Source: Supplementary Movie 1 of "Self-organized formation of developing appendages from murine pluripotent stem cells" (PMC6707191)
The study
The authors grow mouse embryonic stem cells as floating three-dimensional aggregates (about 3000 cells each, SFEBq culture) and adjust signalling factors, aiming to make limb bud-like tissue in culture.

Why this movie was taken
It follows an early stage of the protocol, culture day 3.5 to 5. In this protocol BMP4 (10 ng/ml) and Matrigel (4%) are present from day 1 to 5. The cells carry 7Tcf::Cherry, a red fluorescent reporter of Wnt signalling activity. Left panel: 7Tcf::Cherry alone (red). Right panel: the same red signal merged with bright field. The right panel is labelled "PPS differentiation (Day 3.5 - 5)"; PPS means posterior primitive streak, the cell state being tested for. The printed clock (h:min) runs from 00:00 to 36:00 over 217 frames, so about 10 min per frame by calculation. No scale bar is visible.

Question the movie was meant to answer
Does Wnt reporter activity in the aggregate change over this period, and if so when and where, and does the aggregate's form change?

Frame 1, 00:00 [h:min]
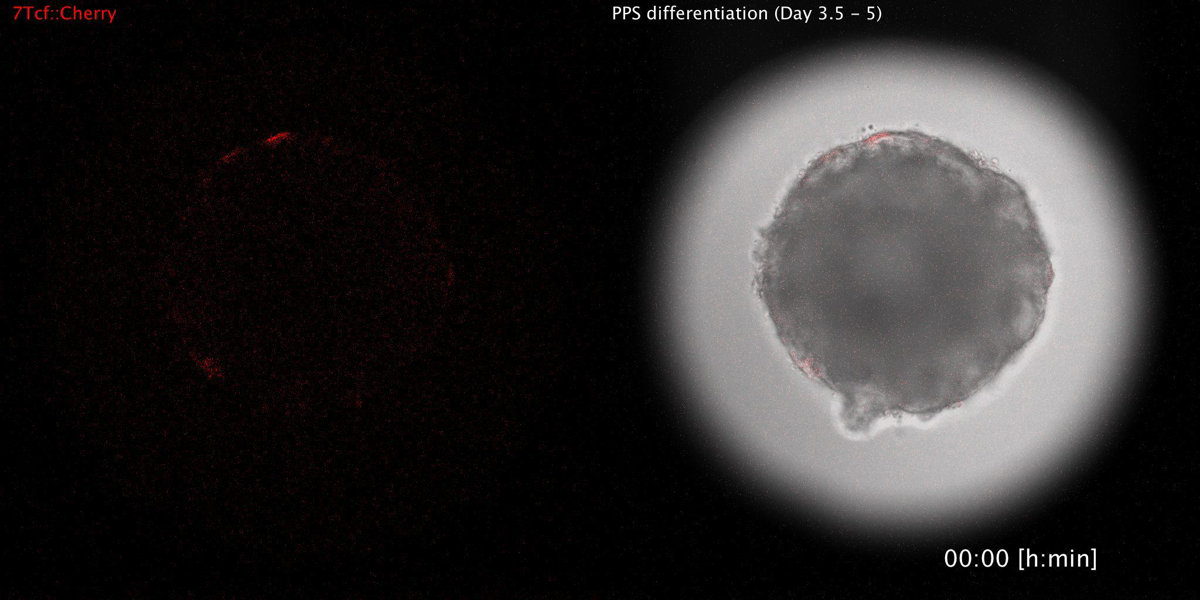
The system is a floating ball of roughly 3000 mouse embryonic stem cells at day 3.5, after about two and a half days in BMP4 and dilute Matrigel. In the embryo, BMP4 from extraembryonic tissue raises Wnt3 in the adjacent posterior epiblast, and BMP4 also induces Wnt3 directly in cultured mouse ES cells (PMC10233716). Wnt stabilises β-catenin, which joins TCF/LEF factors on DNA and helps switch on primitive streak genes such as Brachyury. The 7Tcf::Cherry reporter reads that last step through TCF-binding sites. Because Cherry must be made and mature, and then persists, it lags the onset of signalling and is slow to report its end. The experiment asks whether uniformly supplied BMP4 leads these cells to raise Wnt signalling, and whether they do so everywhere or in one region.

At this point Wnt output is low across the aggregate. Only a few small groups of cells at the surface report it, the strongest a thin, flattened patch and another a more diffuse cluster further round the rim. These may be the first responders, or flat surface cells of a different character. The interior carries only a weak haze barely above the medium, which could be autofluorescence, though thick, opaque tissue could also hide weak expression. The aggregate is compact and nearly round, with one small bud and a few loose, probably shed, cells. It has no clear axis yet.

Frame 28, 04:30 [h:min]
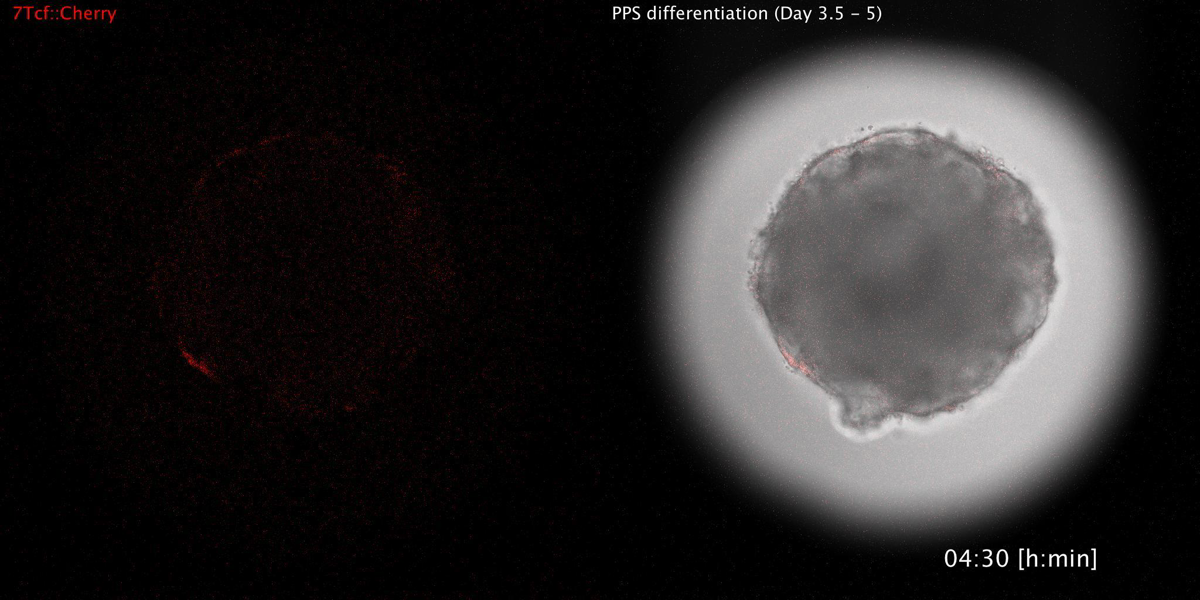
The aggregate as a whole has not yet raised its Wnt output; over these 4.5 hours the reporter-positive cells at its surface are mostly rearranging. The strongest patch at the start stretches into a thin line along the rim and falls to about a third of its brightness, while the diffuse cluster near the bud tightens into a flat strip and is now the brightest site. A weak, patchy signal also appears in the rim on the side away from the bud.

Because Cherry is long-lived (red fluorescent proteins have a half-life of about a day, PMC9395189), the fading probably does not mean that Wnt signalling switched off. More likely the cells spread thinner or slid out of the focal plane, and the same kind of movement could have brought the other cluster into focus. This favours mobile, flattened surface cells over a fixed signalling centre, though their identity is unknown.

The interior haze is only slightly stronger relative to the medium, too little to tell new reporter from autofluorescence. The aggregate's diameter grows by only 2 to 3 percent and it remains round, with the same bud, so no axis has formed.

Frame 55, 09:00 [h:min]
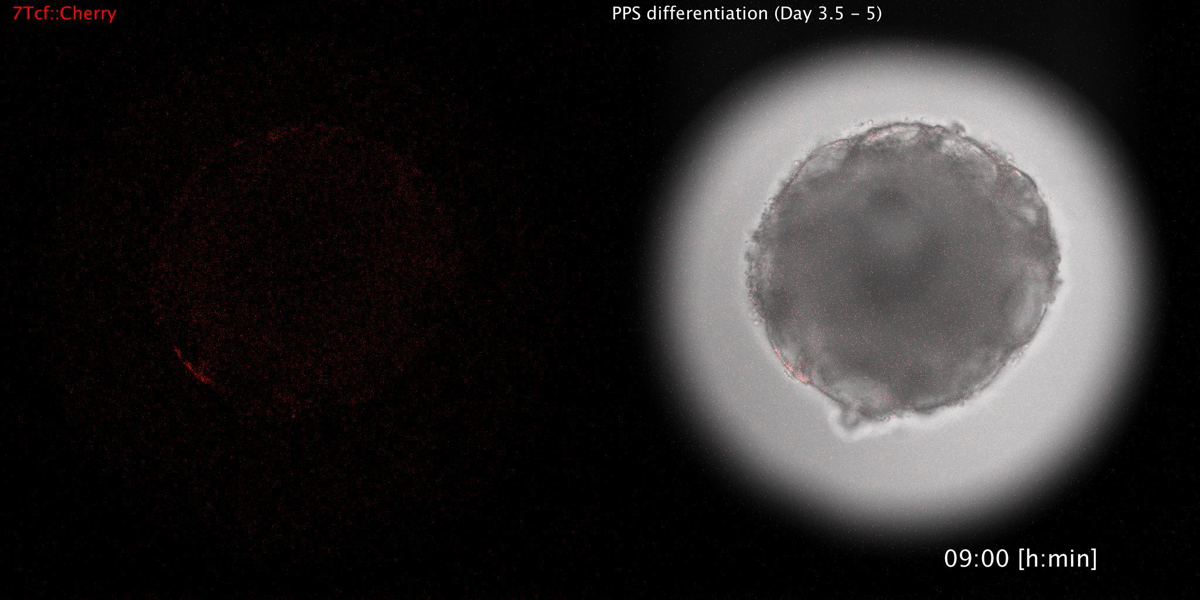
The aggregate is still keeping Wnt output low, about a day and a half after the movie's cells entered day 3 and a little over a day before BMP4 treatment ends, but its inner tissue may just be starting to respond while its outer tissue begins to reorganise. A faint, even haze has strengthened through the outer part of the interior, by roughly half since 04:30 where it faces the bud, whereas the centre and the side away from the bud hardly change. New Cherry in many cells would explain this slow rise; thinner tissue or autofluorescence could contribute while the signal is this weak.

The flat strip of reporter-positive cells near the bud stays in place, becoming only a little longer and thinner. That weakens my earlier emphasis on mobile surface cells, at least for this group. It does not visibly recruit its neighbours either, so there is no sign yet of Wnt activity spreading from it. Elsewhere the rim signal flickers near the noise level.

The more obvious change is in form: translucent pockets widen beneath a thin, smooth outer layer on the side away from the bud and along one flank. The surface cells are probably acting as an epithelial sheet, with fluid or loose matrix collecting beneath them, although thinner tissue in this plane could look similar. The aggregate grows by only a few percent and stays round.

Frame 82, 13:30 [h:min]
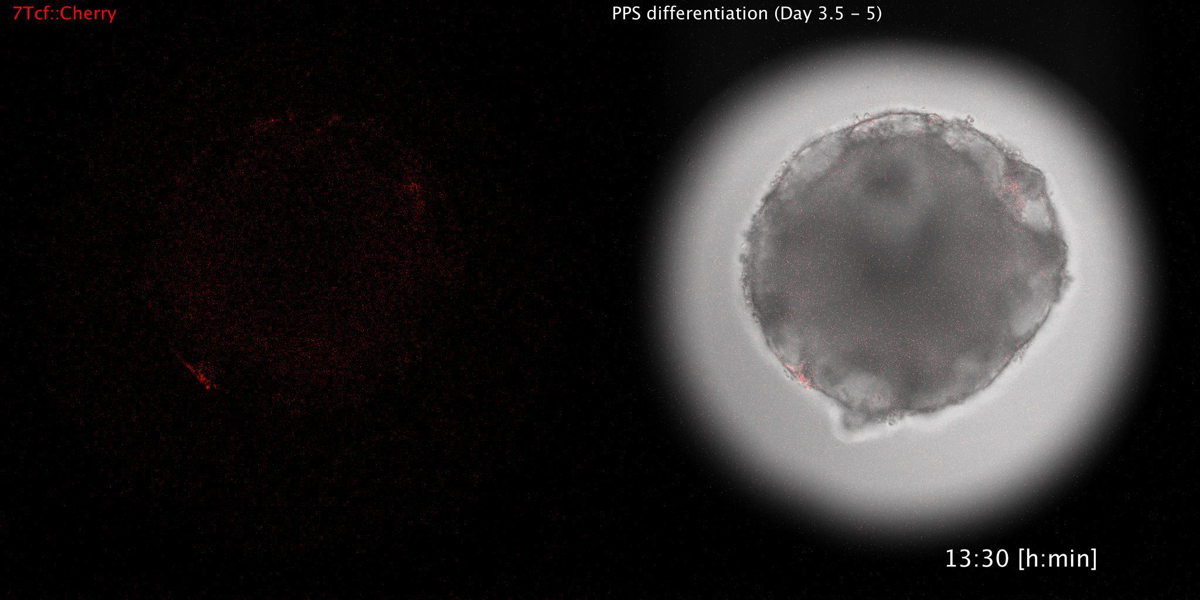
Cells of the dense core are beginning to raise Wnt output in one region, and a second small group outside it also starts to report. The haze in the inner tissue keeps strengthening where it faces the bud and along both flanks, and by about 12:00, day 4, it forms a dim crescent, while the side away from the bud does not rise. It is still weak, roughly half as strong again as at 09:00, but its slow and regional growth fits many cells accumulating Cherry together.

The second group appears from about 11:00 on the flank roughly opposite the original strip, and its brightness about doubles by 13:30, so unlike the earlier rim flicker it looks real. These cells lie beside an enlarging translucent pocket, apparently beneath the outer layer. New signalling would explain the gradual rise, but positive cells moving into focus or clearer tissue unmasking old signal could do the same. The original strip contracts into a short, compact patch and still recruits no neighbours.

The outer layer is lifting further from the dense core, especially around this flank pocket and on the side away from the bud. Fluid accumulation or loosening cell contacts could do this; the pocket's proximity to Cherry does not show that Wnt causes it. The aggregate enlarges by a few percent and bulges slightly at this flank, with no clear axis.

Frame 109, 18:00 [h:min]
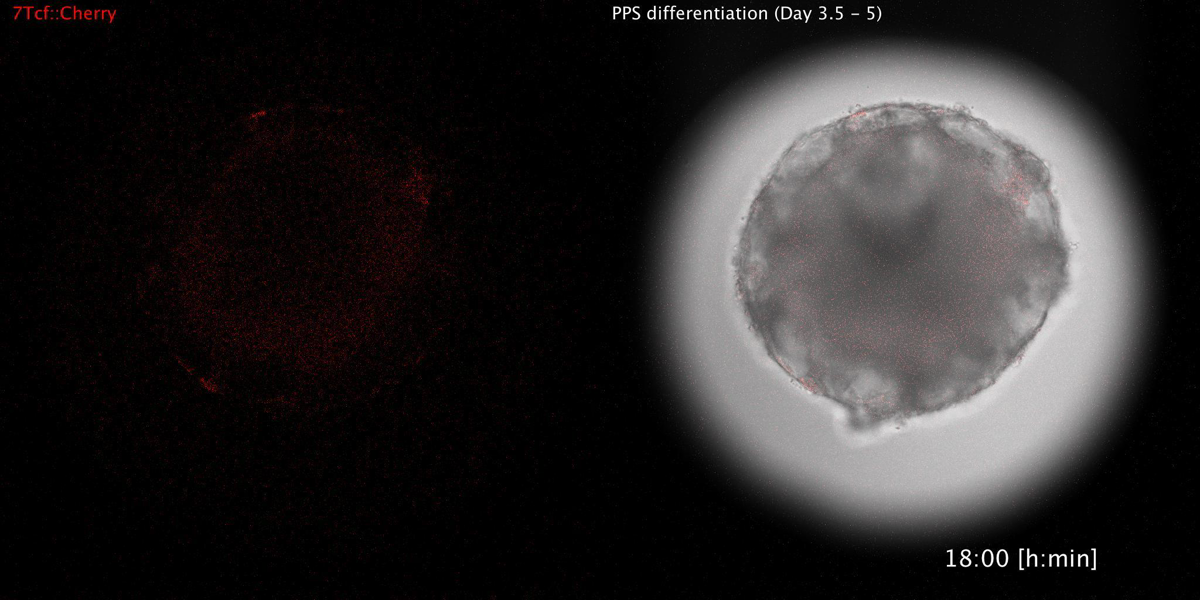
The dense core is now raising its Wnt output faster, and the faint response seen around day 4 becomes visible by eye as a grainy signal. The rise steepens from about 15:00 to 16:00, strongest toward the bud and along the flank with the second group; the opposite flank lags behind, and the centre and the side away from the bud stay darker. A slow, diffuse rise fits many cells each accumulating Cherry, rather than a few bright cells migrating in. The core transmits only slightly more light than before, so clearing tissue alone is unlikely to explain it. The bias could mark an early Wnt domain, but the opaque tissue may hide signal in the darker part.

The surface groups do not visibly lead this rise. The original strip thins and dims, and the flank beside it is the slower one to respond; the flank group is brightest around 14:20 to 15:30 and then becomes more diffuse, and a small patch persists in the outer layer opposite the bud. This weakens the idea that Wnt activity spreads from the first strip.

The aggregate grows slightly and keeps its peripheral pockets and rounded form, so any bias in signalling has not yet produced an axis.

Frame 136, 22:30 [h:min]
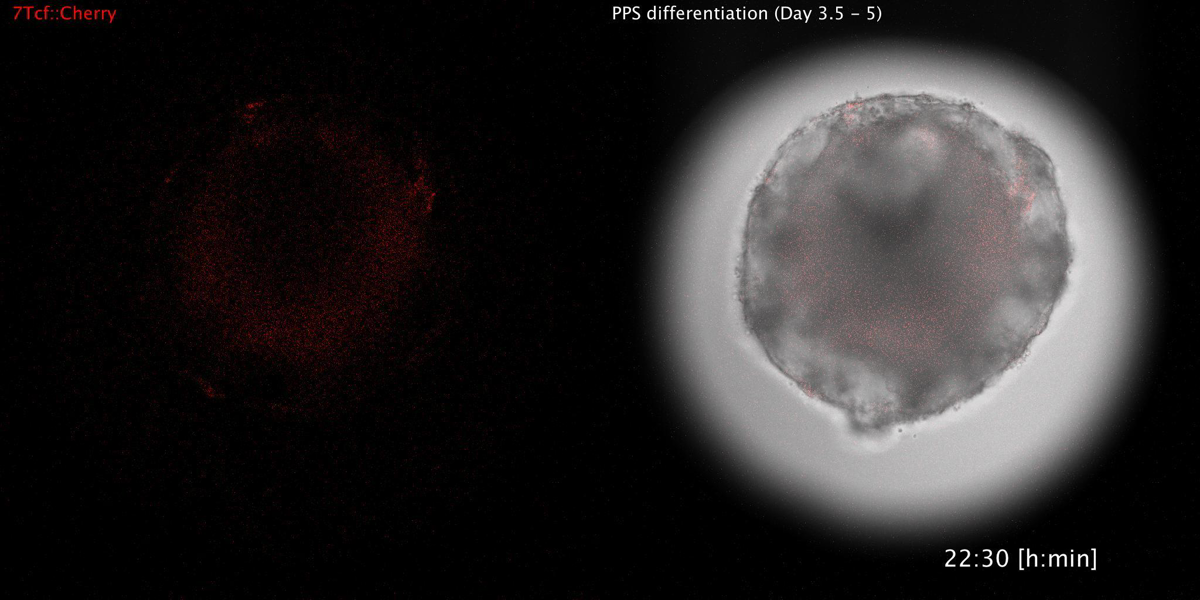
The dense core keeps raising its Wnt output at a steady pace, and the response is now plain. Cherry joins into a broad crescent along the core's bud-facing side and both flanks, leaving the centre and most of the side away from the bud low. The flank nearer the original strip is still the weaker of the two, so the core's regions are rising on different schedules. Many neighbouring cells are probably accumulating reporter together. With BMP4 supplied to the whole aggregate, this could reflect endogenous Wnt signalling between core cells, but the movie does not show the ligand source.

The low region may be partly masked, since it includes the most opaque tissue. Yet a paler, rounded area beside it is also mostly weak, so opacity may not be the whole explanation; that area could be a cavity with few cells.

The loosened outer tissue and bud remain largely negative, apart from the small surface groups. The flank group sharpens without visibly seeding the crescent. Near the bud and at this flank, the translucent spaces widen and the outer layer bulges, but the aggregate has not elongated.

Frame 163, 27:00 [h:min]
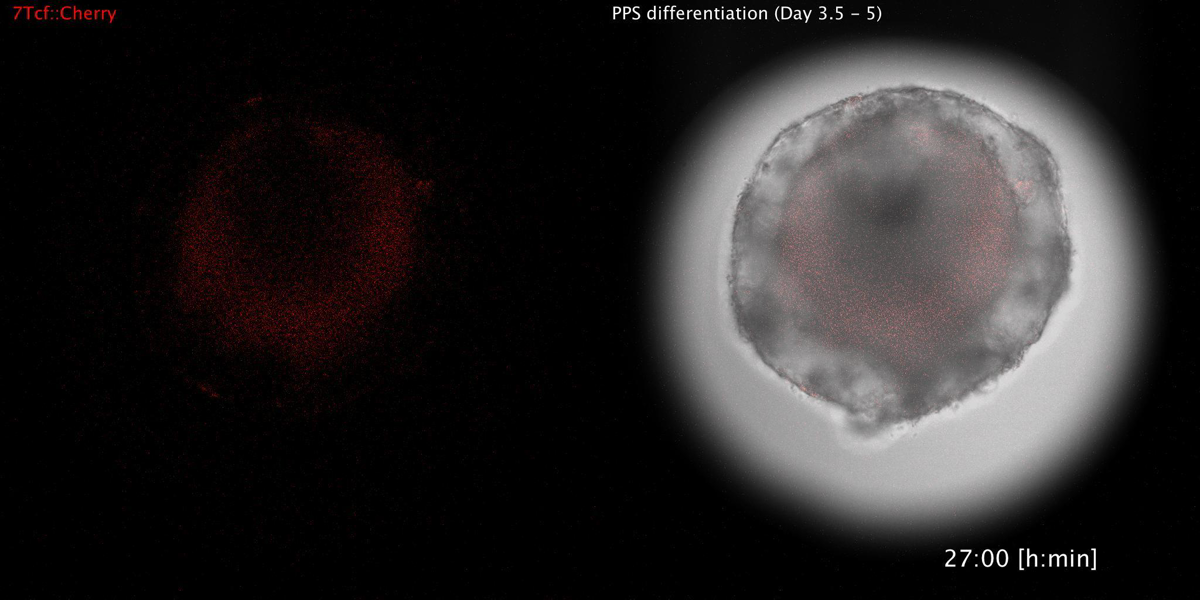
The core cells keep raising their Wnt output, and the response is becoming a tissue-level domain. Cherry brightens gradually through the crescent, and the flank that lagged has now caught up with the bud-facing side. A faint rim along the edge away from the bud is not closing: it strengthens on the half toward the second flank group but dims on the other half. Such an even rise in the crescent fits many cells still transcribing the reporter, although a long-lived protein would also accumulate under constant signalling. In the caudal embryo, Wnt3a and Brachyury sustain each other (PMC12157472); a similar loop may act here, but is not tested. Light loss in deep tissue could darken the centre, but does not easily explain why the bud-facing side and flanks outshine the opposite edge.

The core also separates more clearly from the outer tissue, with a smoother edge and wider translucent spaces, and its bud-facing side draws inward from the outer layer. The outer tissue stays mostly negative, so the two compartments probably differ in cell state or in their response to Wnt. The flank group shrinks to a small cluster beside the core and the strip near the bud stays faint, further evidence against either driving the domain. The aggregate enlarges slightly without elongating.

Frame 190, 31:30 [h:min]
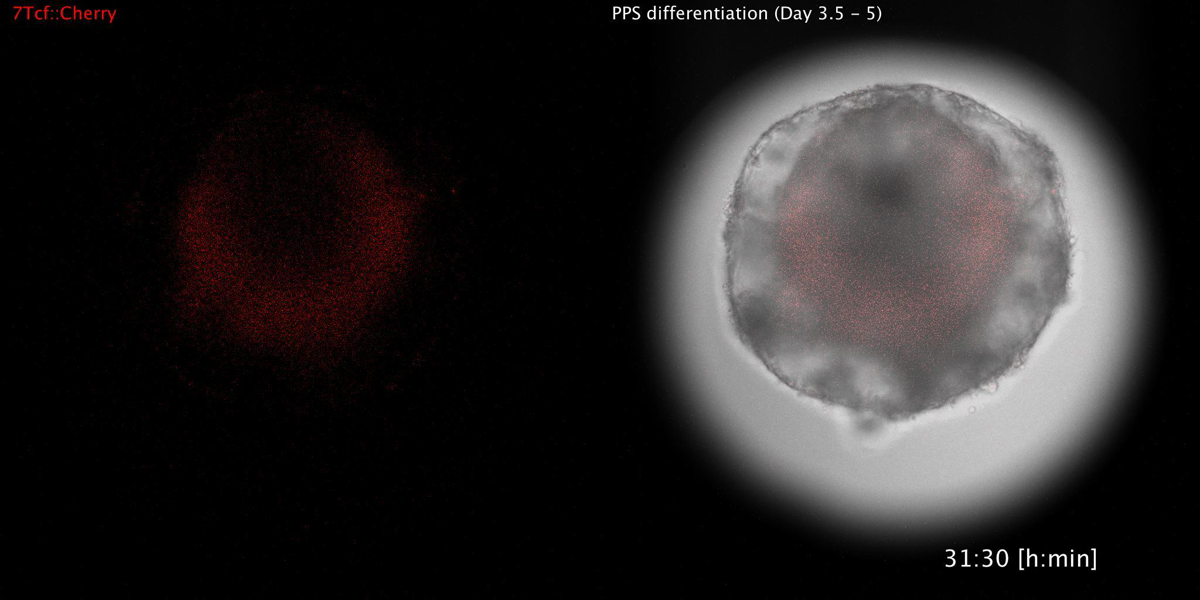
The core is now strengthening an asymmetric Wnt response. Cherry rises gradually in the bud-facing part, by about a tenth, and more along both flanks, by roughly a fifth, while the cap away from the bud stays low. The rim along the cap's edge dims over most of its length while the flanks brighten, so the response now has the shape of a cup with an open end. Because BMP4 is supplied all around, this bias probably reflects differences in the cells' competence, or locally produced Wnt ligands and inhibitors. The rim's fading over a few hours is quick for stable Cherry, so positive cells may have moved out of the plane or been displaced by negative ones. The cap's outer edge is fairly translucent, so opacity alone is a poor explanation for its weak signal, though the dark centre could still be masked.

The cap also extends slightly toward the outer layer, narrowing the space there, while the bright band on the bud side moves further from the bud; a small shift of the core in that direction, or growth, could do this. A small positive bulge appears on the flank nearer the original strip from about 28:30, then becomes less distinct. The two earlier surface groups largely fade while the core brightens, so its response does not depend on their staying visible. Overall size and roundness barely change.

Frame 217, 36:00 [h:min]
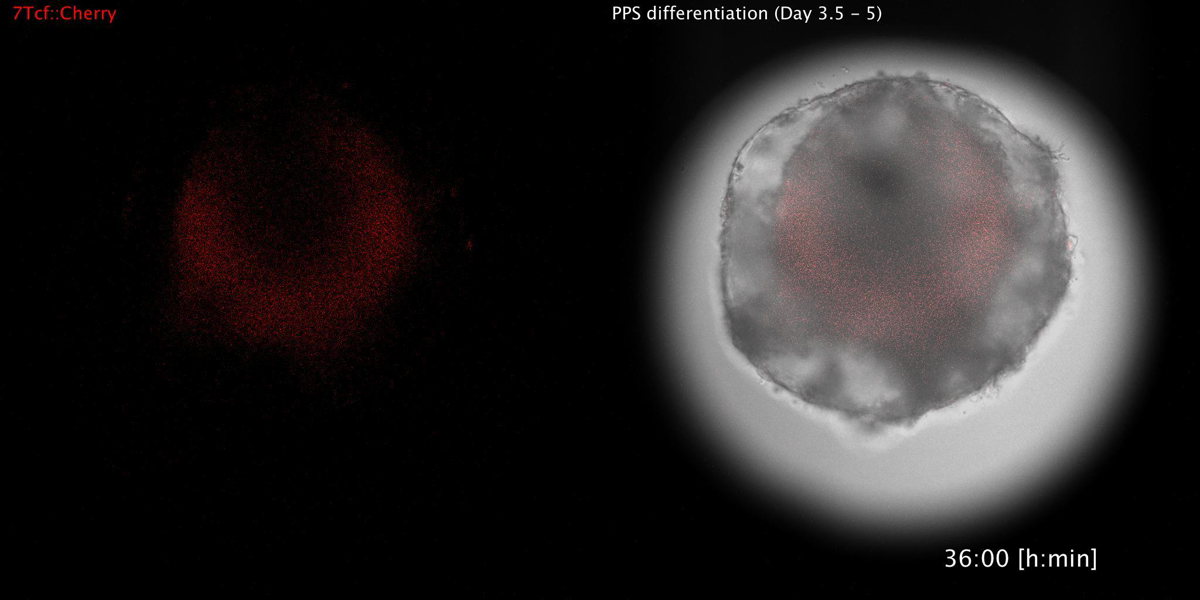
The core cells now hold an asymmetric Wnt response more than they expand it. Cherry rises by only about a tenth, most along the flanks, and the cup keeps its low-signal cap away from the bud. Reporter production may be approaching balance with dilution by growth and slow breakdown, but a near-plateau in this stable protein cannot show whether signalling itself is steady or already declining. A tiny positive spot in the outer layer at one flank, clearest from 35:20, stays isolated from the core.

The outer tissue keeps remodelling: spaces near the bud and beside the cap open further, and the bud flattens into a broad, blunt cone, probably as its cells merge into the outer layer. In the authors' film of the next step, the tissue wrapping the inner cell aggregate at day 5 is labelled an amnion-like membrane, which fits the thin outer layer here.

Over the movie, the core's Wnt output rises faintly from about 8 to 10 hours, forms a dim crescent by 12:00 (day 4), climbs more steeply from about 15:00 to 16:00, and becomes regional while the aggregate stays roughly round. This regional Wnt response is compatible with a posterior streak-like state, but showing that identity needs markers such as Brachyury.

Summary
In this aggregate, uniformly supplied BMP4 is followed by a delayed, regional Wnt response in an inner core. BMP4 raises Wnt3 in epiblast and in mouse ES cells (PMC10233716); β-catenin with TCF/LEF then activates streak genes. 7Tcf::Cherry reports that TCF step late and persists afterwards.

At first Wnt output is low except in small surface groups, while translucent spaces start opening beneath a thin outer layer. A faint rise in the inner tissue emerges at about 8 to 10 hours and forms a dim crescent by 12:00, day 4. A second small group becomes positive on the opposite flank from about 11:00. The core's rise steepens from about 15:00 to 16:00, first on the bud-facing side and one flank; the other flank lags and has caught up by 27:00. By 31:30 the core is a cup covering the bud-facing side and both flanks, with a weak cap opposite, where a faint rim dims. The rise slows by 36:00, though stable Cherry cannot show whether signalling is steady or already falling. Meanwhile the core, at the end about two-thirds of the aggregate's width, and the loosened outer tissue become distinct, and the aggregate widens by nearly 20% without elongating. Local Wnt production or differing competence probably explains the pattern.

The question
Largely answered for this aggregate. Wnt reporter activity clearly rises: the core is barely above the medium at 00:00, faint at 09:00, a crescent by day 4 and strong at 27:00 and 36:00. Signalling must start earlier than the visible rise, because Cherry lags. It is regional, strongest in the flanks and bud-facing part of the core, although opaque tissue may hide signal in the centre. This matches the authors' description of polarised positive cells in the inner cell aggregate from day 4. Form also changes: a compact ball becomes a core within looser, partly translucent outer tissue, clearest at 27:00 and 36:00, with no elongation. One aggregate without a BMP4-free control cannot show that BMP4 causes this, and without markers the movie cannot establish posterior streak identity.

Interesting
First, the core and outer tissue separate, and only the core becomes broadly Wnt-positive. In the authors' next film, the covering peeled from a day 5 aggregate is labelled an amnion-like membrane. In mouse embryos the amnion is a thin layer of squamous ectoderm and mesoderm (PMC3163621), so the thin outer layer here may be similar. I am confident of the separation; the identity is not shown by this movie. Sections stained for Brachyury, E-cadherin, laminin, GATA6 and TFAP2C, or single-cell RNA sequencing, would test it.

Second, the core becomes asymmetric under uniform BMP4, with the open end of the cup away from the bud. Other mouse ES cell aggregates also localise Brachyury to one end without a localised signal (PMC5702072). Local Wnt ligands or inhibitors such as Dkk1 could break the symmetry. I am fairly sure of the pattern in this plane, but alignment with the bud may be chance. Light-sheet imaging of many aggregates, in situ hybridisation for Wnt3 and Dkk1, and blocking Wnt secretion would help.

Third, the early positive surface groups fade without visibly seeding the core response, and the flank beside the first strip is the last to rise. They may be a separate lineage rather than organisers. I am moderately sure, because contacts outside this plane are unseen. Photoconversion tracking and targeted ablation would test their role.

